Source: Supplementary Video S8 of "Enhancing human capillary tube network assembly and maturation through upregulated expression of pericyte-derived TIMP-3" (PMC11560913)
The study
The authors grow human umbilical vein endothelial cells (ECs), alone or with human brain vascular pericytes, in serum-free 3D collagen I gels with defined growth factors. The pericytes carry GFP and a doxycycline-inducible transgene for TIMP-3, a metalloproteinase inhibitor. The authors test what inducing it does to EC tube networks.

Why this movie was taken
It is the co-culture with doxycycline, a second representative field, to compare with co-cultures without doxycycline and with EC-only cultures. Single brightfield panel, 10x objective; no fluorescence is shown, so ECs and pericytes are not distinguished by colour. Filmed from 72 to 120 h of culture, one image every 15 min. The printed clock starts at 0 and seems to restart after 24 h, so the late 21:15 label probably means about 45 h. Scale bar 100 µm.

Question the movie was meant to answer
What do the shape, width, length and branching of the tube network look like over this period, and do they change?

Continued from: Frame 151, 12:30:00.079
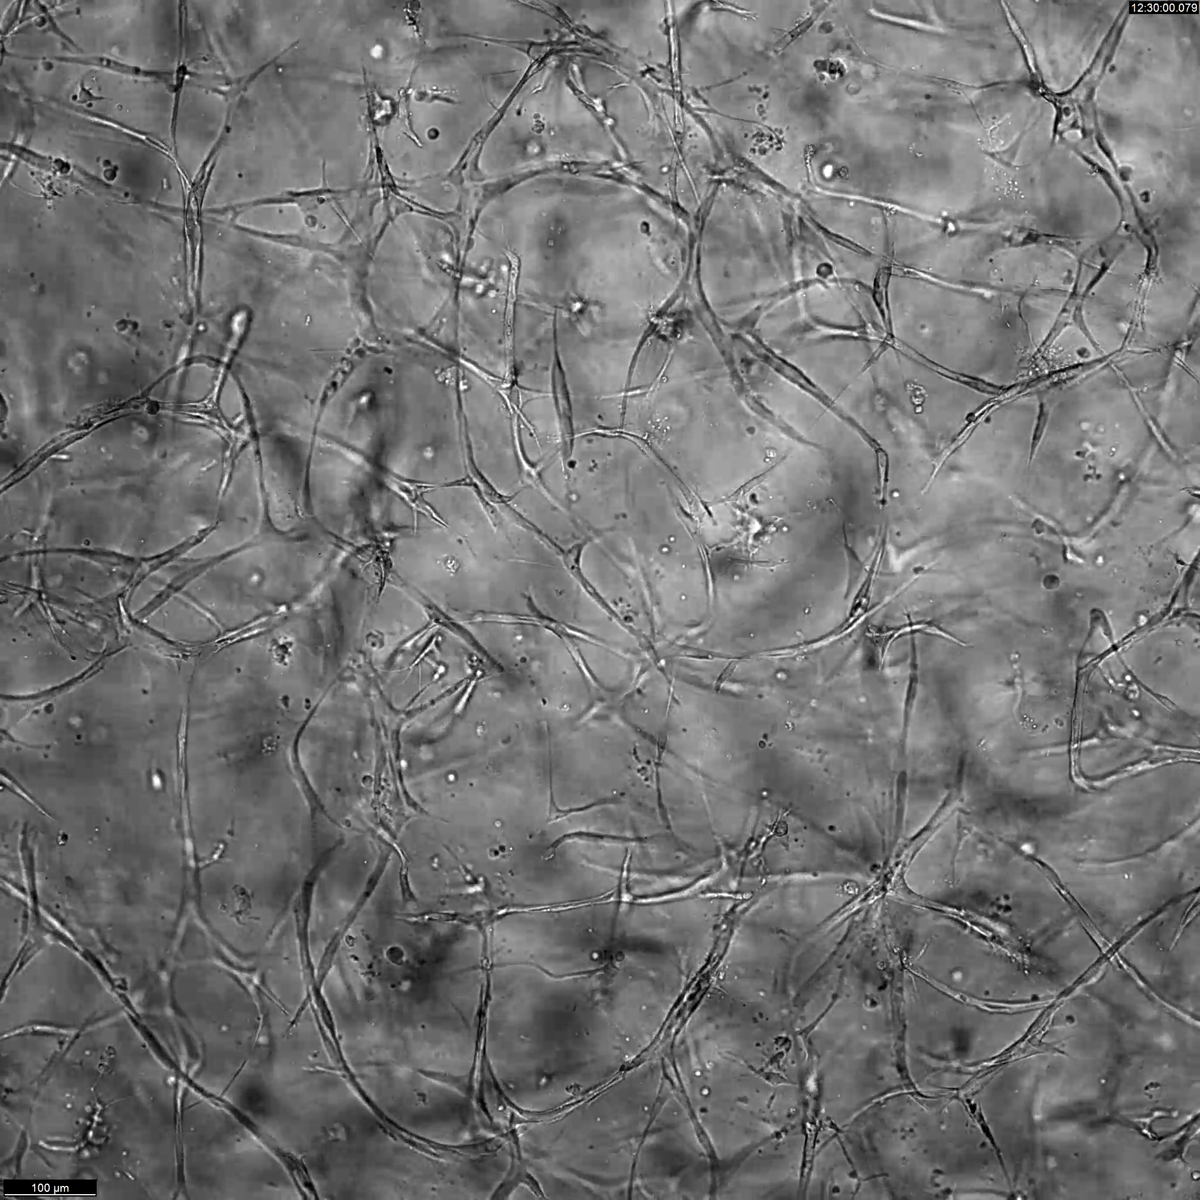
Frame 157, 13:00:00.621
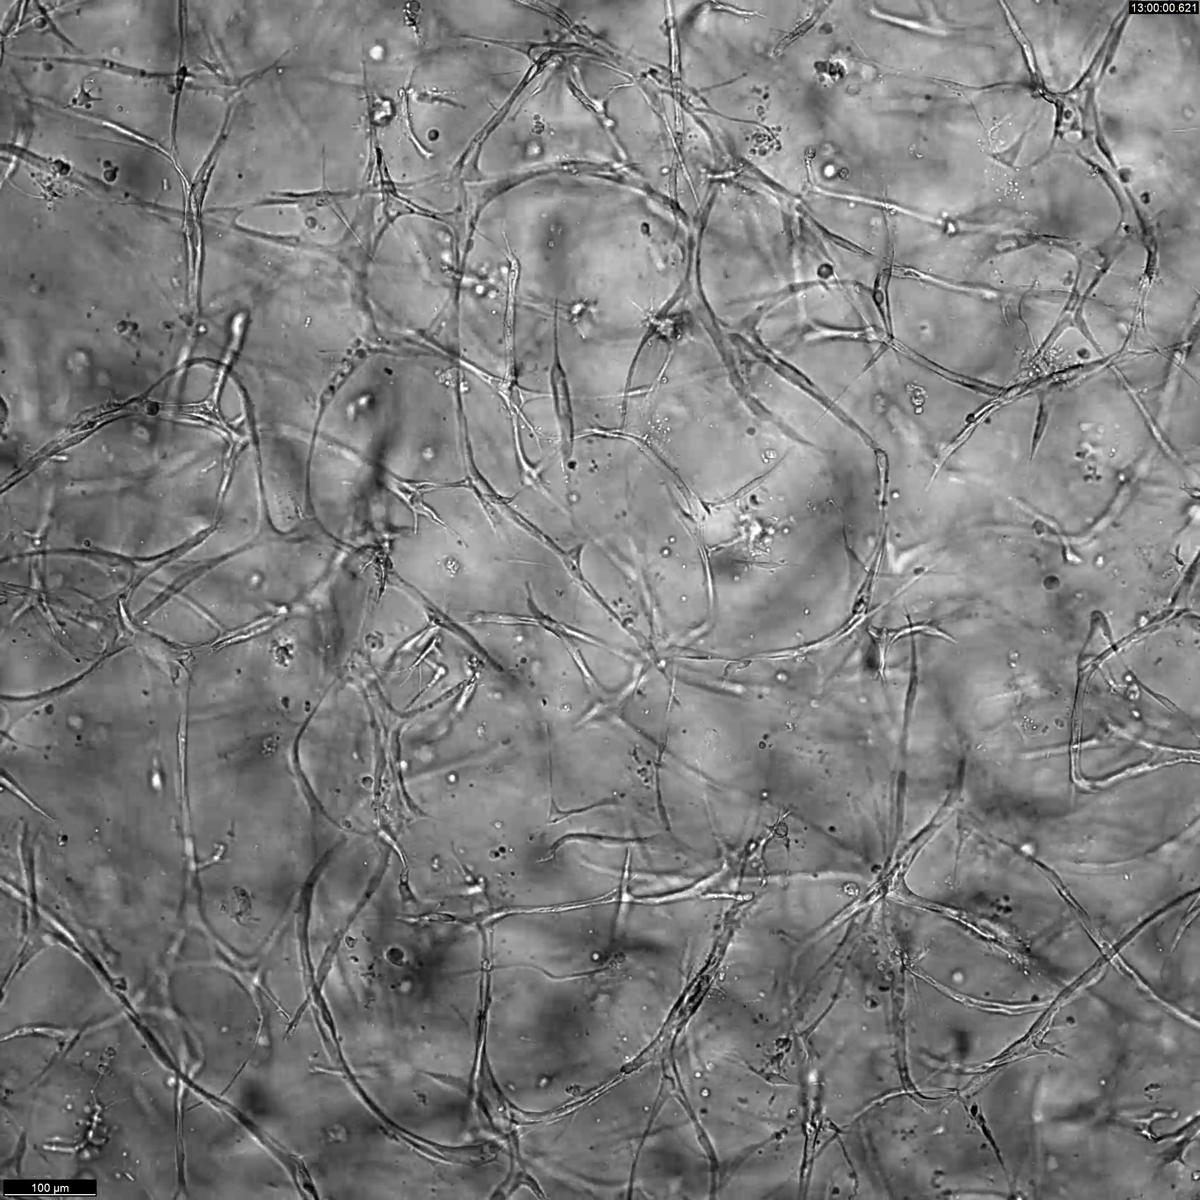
The network is mostly holding its form this half hour, and remodelling is confined to single cells at junctions. At the lower edge of the looped tubes on the left, a slender strand between two neighbouring nodes gives way to a broader, faint web with a pointed process at one corner. A cell there has probably flattened and spread across the gap. This could be an EC widening its contacts or a pericyte spreading over the junction, and refocusing may add to its apparent breadth.

To the right of the central junction, the club-shaped spur left by the parted cord thins and shortens from nearly 40 to about 25 µm, and a small lens-shaped lobe bulges beside its base on the long arc, which fits a protrusion being drawn back into its parent cell.

The recently remade connection on the right persists, so it was more than a momentary contact. The elbowed vertical trunk, long arcs and tube calibre do not change measurably. Tube width therefore stays stable while cells keep reshaping at the nodes, but this field cannot say whether TIMP-3 is the cause.

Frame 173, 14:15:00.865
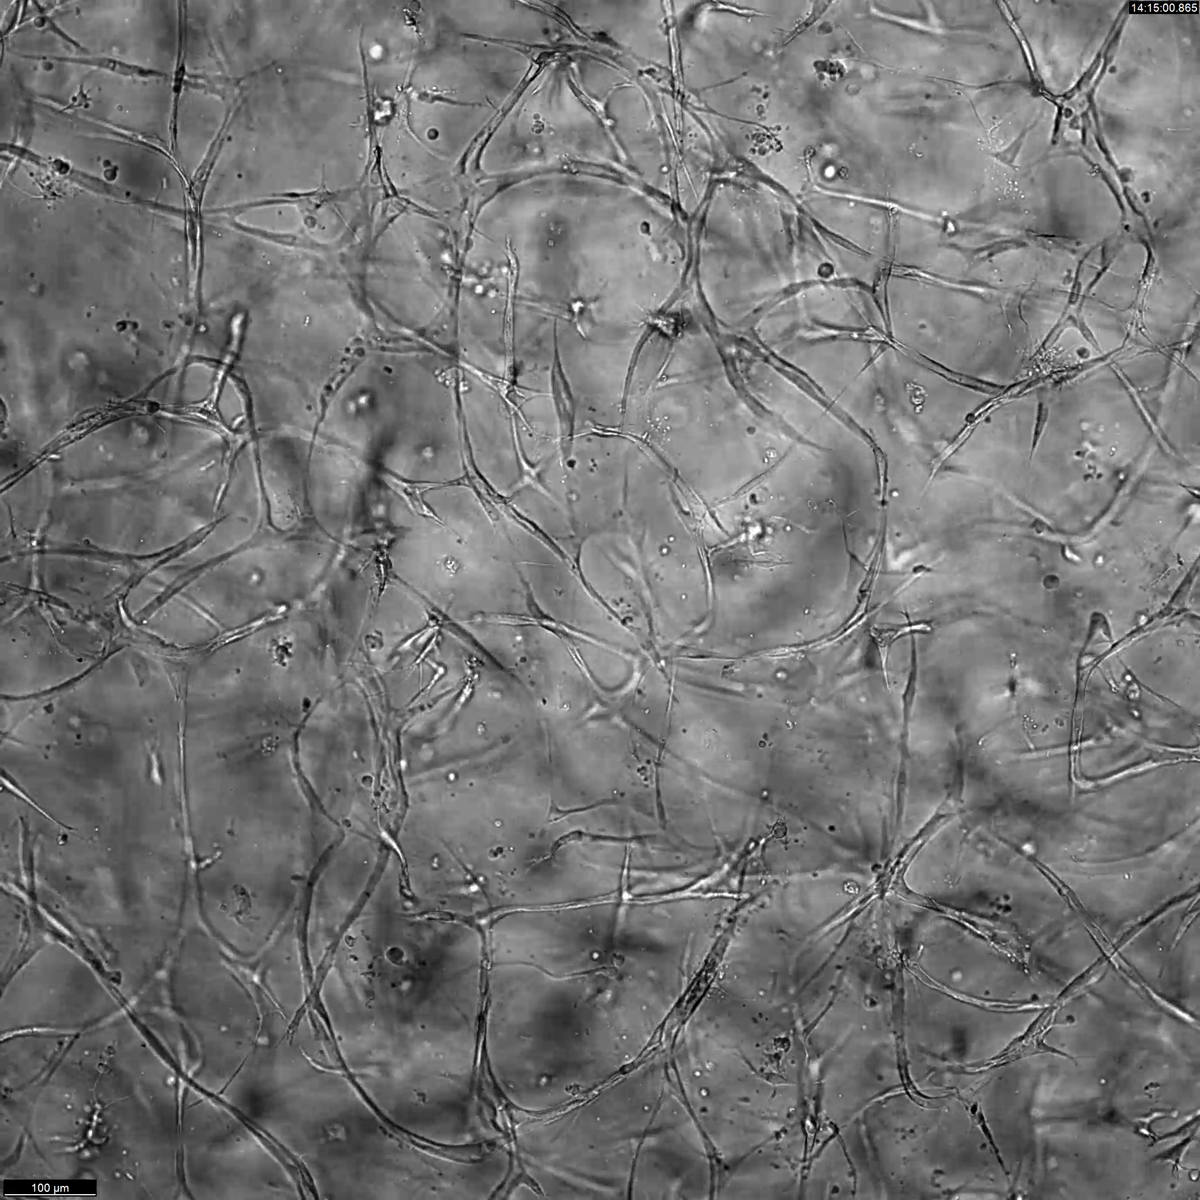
The cells are smoothing and consolidating links under tension, without visibly widening the tubes. In the left looped region, the spread web between neighbouring nodes gathers into a smoother arch, while its pointed corner reaches about 20 µm farther and comes to lie alongside the vertical cord below, so the spread cell probably contracted on one side and extended on the other. Beside the central junction, an angular branch becomes a clearer U-shaped cord around a small opening. On the right, the cell body at the drawn-out branch end slides outward and lengthens, leaving only a thin connection to its branch, and the elbow of the vertical trunk rounds slightly.

Actomyosin contraction could draw spread cells and slack processes into smooth arcs; refocusing may sharpen some of them. The lower part of the cord below the upper-right node stays grainy. The link remade on the left at 12:30 now looks thin or interrupted, and the tip of its lower half runs past the upper one, so it may not be durable. The long trunks persist at similar calibre, but resistance to widening cannot be assigned to TIMP-3 from this culture alone.

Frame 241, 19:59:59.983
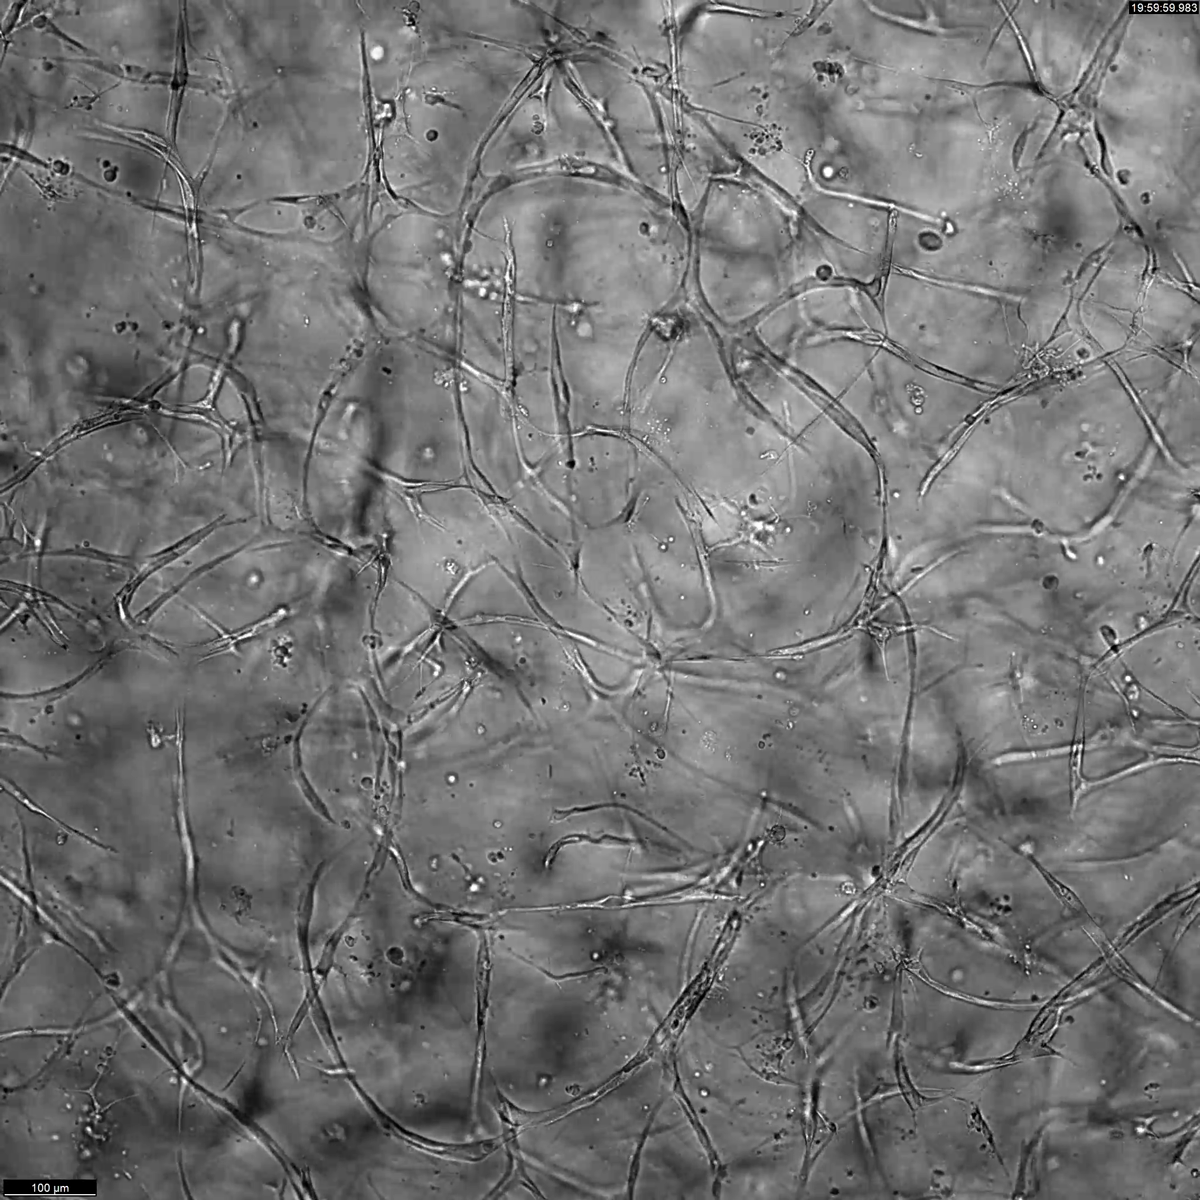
Over these nearly six hours the cells are adding links as well as dropping others, yet most tubes keep their width. At the foot of the elbowed trunk, the sprout that advanced by 08:15 now curves into the trunk, and a straight process lengthens toward a tube on the right. The trunk's side branch, lost from view by 08:15, reappears along its old course, by regrowth or refocusing. Left of the central junction, a new arched cord appears. Tip invasion, or cells following old tunnels, could build these; lumens remain unproven.

Elsewhere, contraction or lost adhesion probably prevails. On the left, a thin vertical strand parts from the looped tubes, whose lower arch opens a small gap, and a long curved tube below breaks. On the right, the cell sliding out of its branch end breaks free by about 15:30, having moved some 65 µm, then rounds up within half an hour and stays rounded, perhaps dying. The slender process below the right-hand diagonal tube shortens until lost from view.

The diagonal trunk is the exception in calibre: it broadens from about 15 to 20 µm between its edges, as lumen expansion or a second cell would do. Continued linking argues against a general motility block; TIMP-3's effect still needs the comparison cultures.

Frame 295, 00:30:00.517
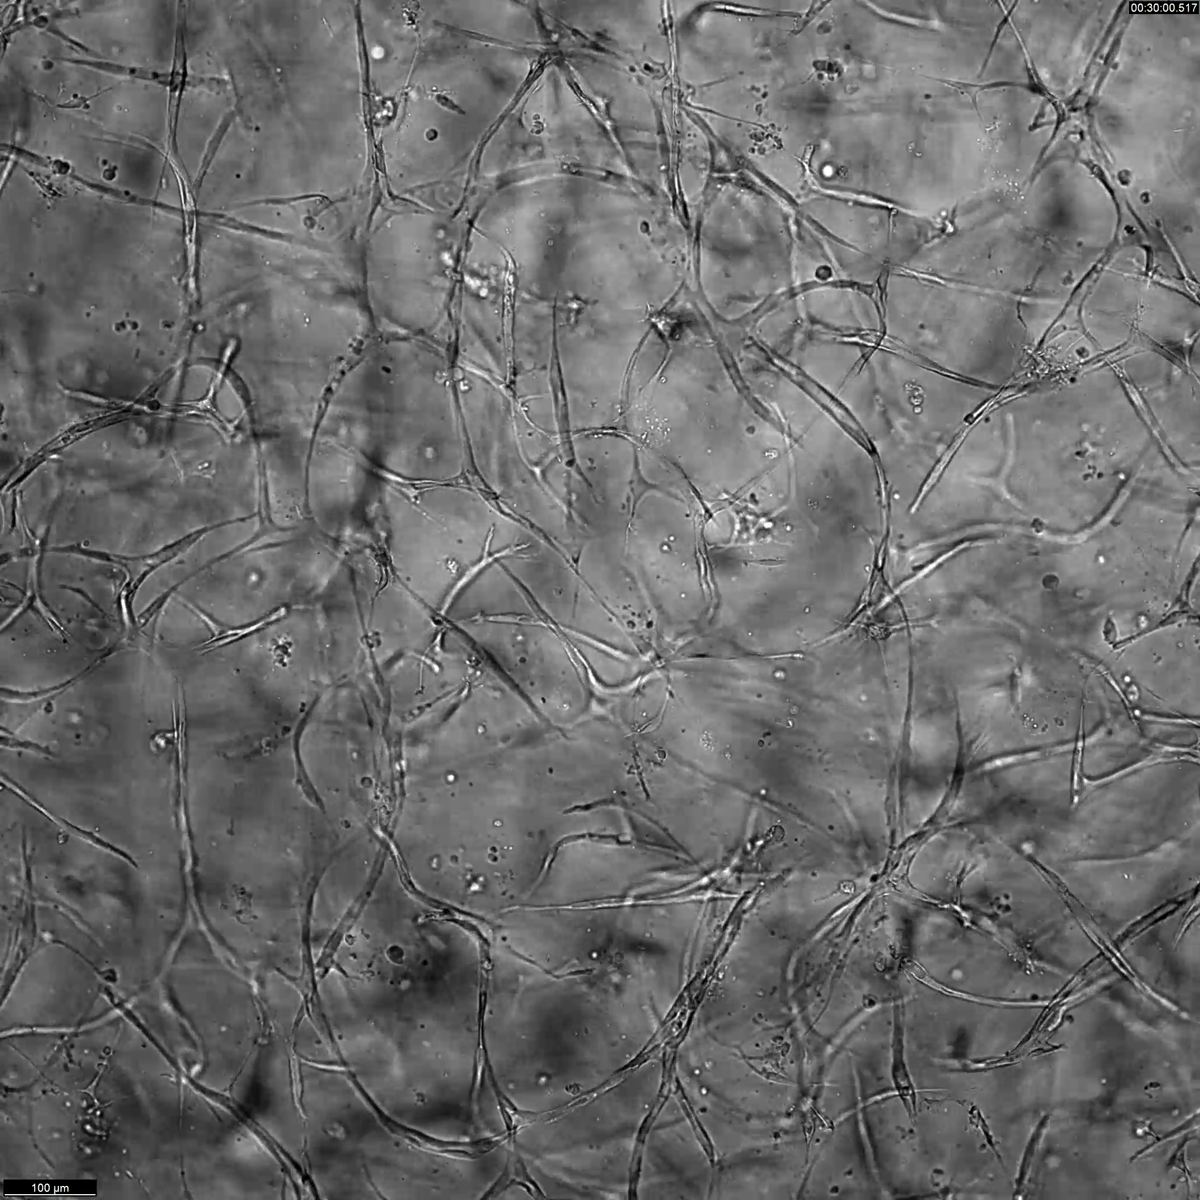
The cells are pruning and rerouting, so the network keeps its extent while junctions change. Assuming the clock reset at 24 h, this covers about 4.5 h. The diagonal trunk separates from its upper junction midway and stays apart as a blunt-ended tube about 20 µm wide, with two clear edges and a paler core that suggest a lumen. The parallel branch remains joined but draws its thin tail back. Along a fine straight process crossing beneath, a thicker cell portion slides out from the right-hand node, then draws back, while the fine thread itself persists.

Left of the central junction, the arched cord that was new at 20:00 grows past the strand it had met and puts out a forked tip. The straight process at the foot of the elbowed trunk lengthens until it overlaps a tube on its right, and a lower-left T-junction becomes a smooth bend as its side cord detaches.

Junction loss followed by actomyosin contraction probably explains the blunt ends, and protrusion along old tracks the advances. Most tubes remain narrow; this is compatible with TIMP-3 restraining widening, but cannot demonstrate it.

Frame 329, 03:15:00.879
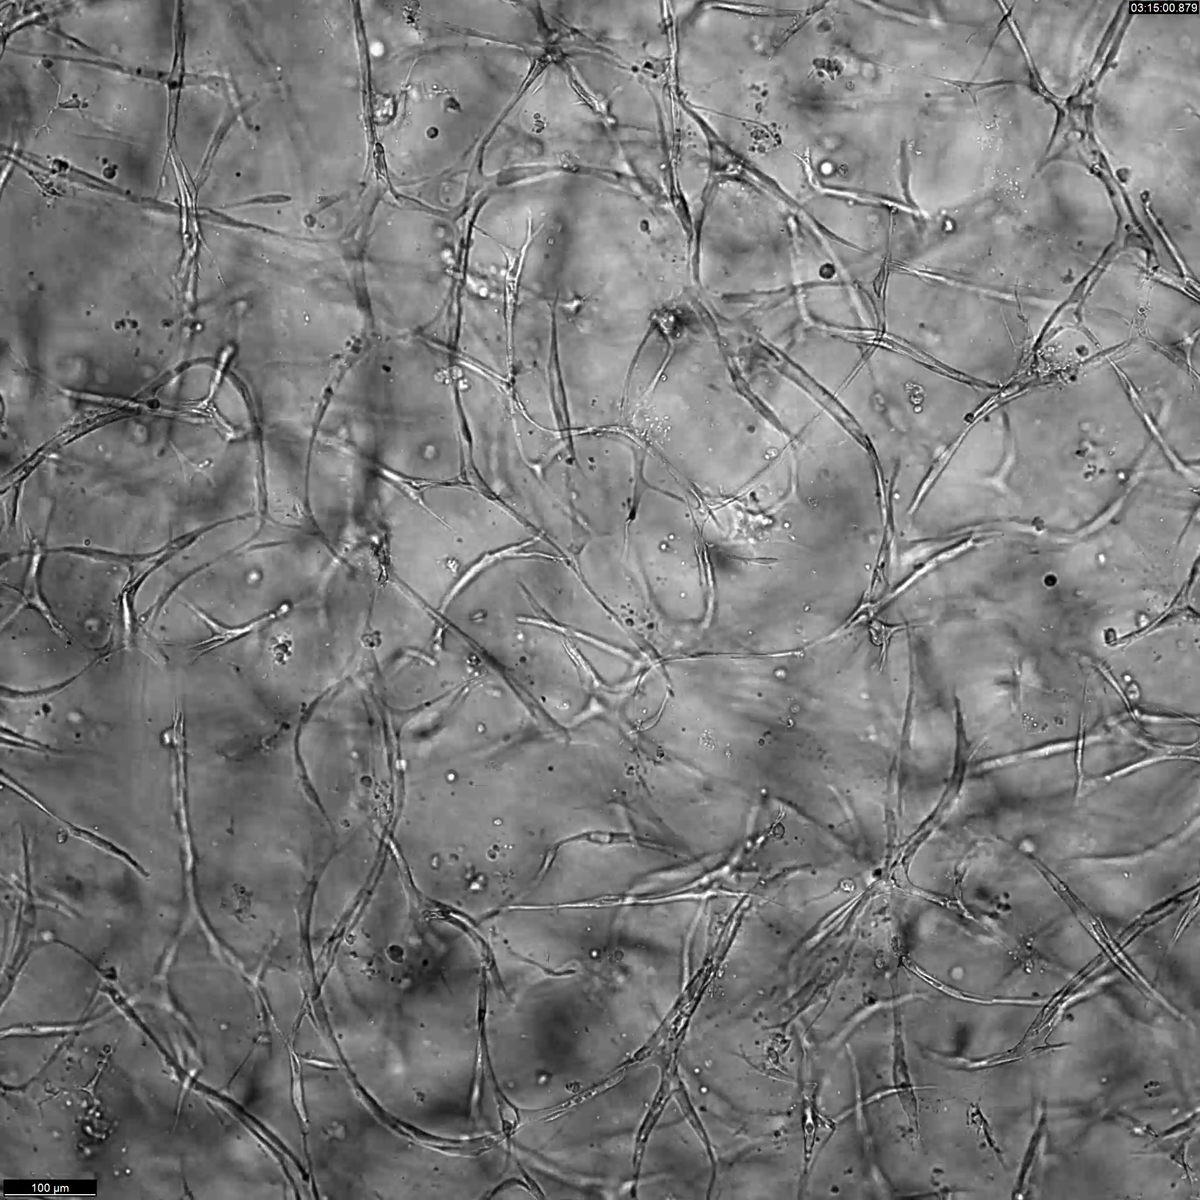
The cells are still exchanging junctions, and cords that lose an anchor straighten under tension. Above the diagonal tube, a curved cord keeps its junction until about 02:00. It then releases its left end and becomes a nearly straight strand, as expected when cell-cell adhesion fails and actomyosin contraction takes up slack. A grainy, spread cell appears between the diagonal tube and its parallel branch, perhaps following an old tunnel between them. The fine straight process below, already present, becomes more distinct along more than 200 µm.

Left of the central junction, the forked limb extends into a smooth arch whose two prongs reach the long cord beside it. Below that arch, a second cord loses its left anchor and draws back about 40 µm to a blunt end, so a gain and a loss occur side by side. The neighbouring angular strand thins, and below the node on the lower right a cord frays into finer processes.

Tube calibre still shows no general increase, so connections change faster than widths; TIMP-3's role remains untested here.

